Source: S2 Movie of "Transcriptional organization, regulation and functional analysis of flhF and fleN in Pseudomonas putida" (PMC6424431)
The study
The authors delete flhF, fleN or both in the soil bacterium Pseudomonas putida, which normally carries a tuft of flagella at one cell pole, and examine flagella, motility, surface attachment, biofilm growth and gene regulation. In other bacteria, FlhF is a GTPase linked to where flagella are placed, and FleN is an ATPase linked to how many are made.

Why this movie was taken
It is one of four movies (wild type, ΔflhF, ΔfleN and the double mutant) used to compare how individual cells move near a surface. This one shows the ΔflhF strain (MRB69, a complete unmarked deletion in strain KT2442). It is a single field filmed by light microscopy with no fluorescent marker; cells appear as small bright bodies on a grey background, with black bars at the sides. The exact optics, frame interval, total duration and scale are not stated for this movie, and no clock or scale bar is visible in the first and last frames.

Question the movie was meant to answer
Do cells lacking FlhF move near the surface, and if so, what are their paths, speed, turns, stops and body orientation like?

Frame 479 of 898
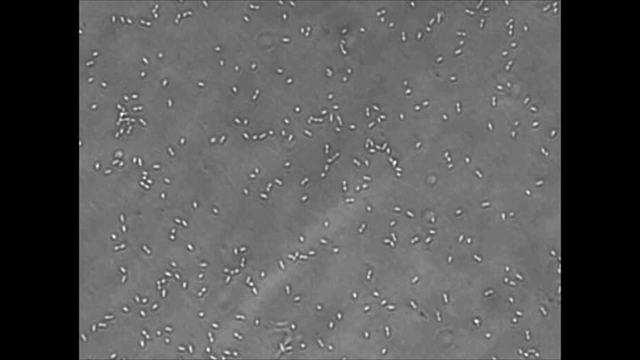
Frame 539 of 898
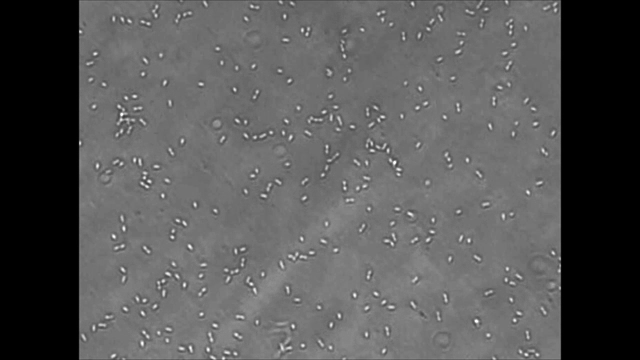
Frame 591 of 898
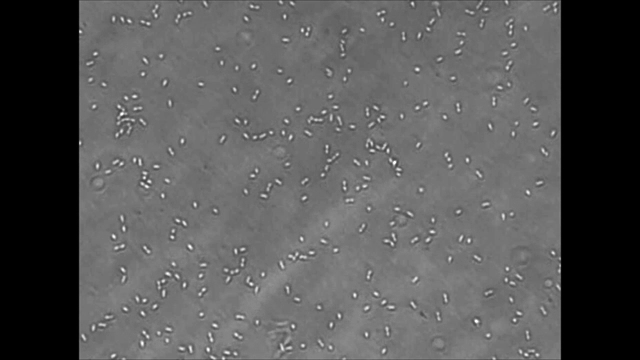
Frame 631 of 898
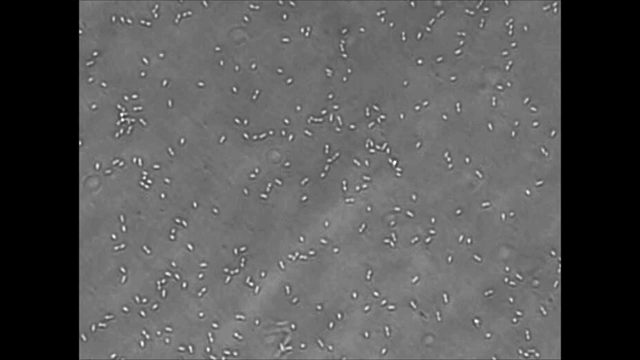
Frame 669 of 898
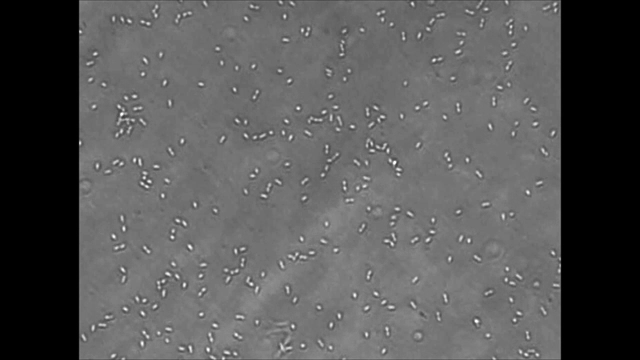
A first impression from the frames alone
A cell already free of the surface waits almost still, then starts a full-speed run. Seen: the cell blurs into a ring, moves two to three body lengths away from the rod, stays nearly still until about 556, then runs at about 0.4 body length per frame. Because it was already out of the surface layer and apart from the rod, adhesion alone does not easily explain the pause. Inference: its motor, filament bundle or stator engagement was off and then on. Most pauses in this movie could be surface holding; this one separates the two possibilities better.

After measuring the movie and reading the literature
A drifting bacterium suddenly starts to swim
One soil bacterium lacking FlhF swam up to another cell, stayed beside it, came loose and drifted for about two and a half seconds without effective swimming, then abruptly swam away; why it stopped and restarted was not tested.

Limits first. This is one event in one cell. Flagella are invisible, so whether the motor was off is untested, and the wild-type movie supplied no qualifying slow, defocused cells, so nothing here tests FlhF.

The event itself is real. A loose cell beside an attached rod blurs into a growing ring from about frame 479, meaning it leaves the focal plane of the attached cells. It drifts away from the rod until 557 and within two frames begins a nearly straight run. In the slow phase it moves 22.7 px in 78 frames, about three body lengths, so it drifts rather than stays almost still. The run covers 120 px in 40 frames, about 0.4 body length per frame as first described. Attached cells do not move and no second ring is present at onset, so stage motion and a replacement cell are unlikely.

Was the cell simply drifting? Partly supported. Of 88 windows from 21 other slow ring tracks in the movie, 15 drifted as far or farther, and 14 as straight. Against this, only 4 of 88 were as persistent by MSD exponent, and diffusion alone predicts about 5 px. Flow, settling or a flagellum turning with weak thrust could all add to the drift. A short tether is excluded by the distance; a long one is not.

The same cell, followed backwards, ran earlier. It left another pair at about 275-291, reached the rod at about 311-313 and remained visible beside it for about 166 frames. The final run is therefore a restart, not a first activation. The stop began at contact with another cell, which weakens the claim that this case cleanly separates surface holding from a motor stop: only the last 78 frames were free.

No clear repeat was found in the three other movies, but only 4 of 31 automatic hits there were viewed, and those movies are poor tests. Uniqueness within this movie is not claimed either.

The paper describes wild-type stops and erratic motility with rare long runs in this mutant, but not this free pause in the passages read. S2 Fig shows interrupted tracks that I could not match to this cell; Fig 3 and S1 Fig show the misplaced flagella. Stops in motor rotation that halt swimming wild-type P. putida are already published (PMC5711944). What remains is one outwardly similar example in a mutant, of modest interest.

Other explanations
1) Held by rod or surface until 557: against, it leaves focus and moves over 20 px. A long invisible tether is not excluded; 0.07. This rival does remain open for the 166 frames beside the rod, where the stop began. 2) A second cell replaces the ring: against, a single continuous ring and none left behind; only every second frame was decoded; 0.04. 3) Flagellum turning with little thrust, or swimming slowly toward the optical axis: for, unusually persistent drift (4 of 88 windows match it), rising defocus, and lateral or subpolar flagella in this mutant; against, other rings also drift up to 29 px in varied directions in the same interval; about 0.35, overlapping with the best explanation. 4) First-ever motor start: against, the same cell ran at about 283-311; under 0.05. 5) Stage motion or repeated frames: excluded for the step by fixed attached cells.

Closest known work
Nearest, PMC5711944 (opened, passages): wild-type P. putida swimming is interrupted by stops in motor rotation, some long enough to halt the body while the bundle comes apart. Same: species, stops in swimming cells. Differs: wild type, labelled flagella. What is left as new: only that 1 cell without FlhF does something similar in outward motion while free of the surface. PMC6855561 (opened, passages): P. aeruginosa without FlhF keeps rotating after tethering more than wild type; tethered cells and the opposite tendency, so it does not support a FlhF-specific stop. PMC9765564 (opened, passages): P. putida runs interrupted by stops and reversals. PMC13188907 (opened, passages): P. aeruginosa pauses in gel and afterwards in liquid. PMC9198570 (abstract only): Rhodobacter with a single randomly placed flagellum stops and restarts. PMC9021275 (abstract only): model of lophotrichous cells with motor pauses.

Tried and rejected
Automatic slow-then-fast search: 2 wild-type, 5 flhF, 10 fleN and 19 double-mutant hits. In flhF, 1 of 5 was a defocused hit, but its window mixes this cell's time by the rod and its free drift; another is the same cell earlier (225-275); the other 3 were not viewed. Of the other movies' 31 hits I viewed 4: a wild-type identity swap with a passing runner, and fleN or double-mutant in-focus slow cells among passing runners with no clear restart. These counts are not used as rates. The 21 ring tracks include 2 with at least 4 fast samples, not viewed, so uniqueness in this movie is not claimed. Blob area is not comparable between movies. Pure diffusion was rejected (22.7 against about 5 px).

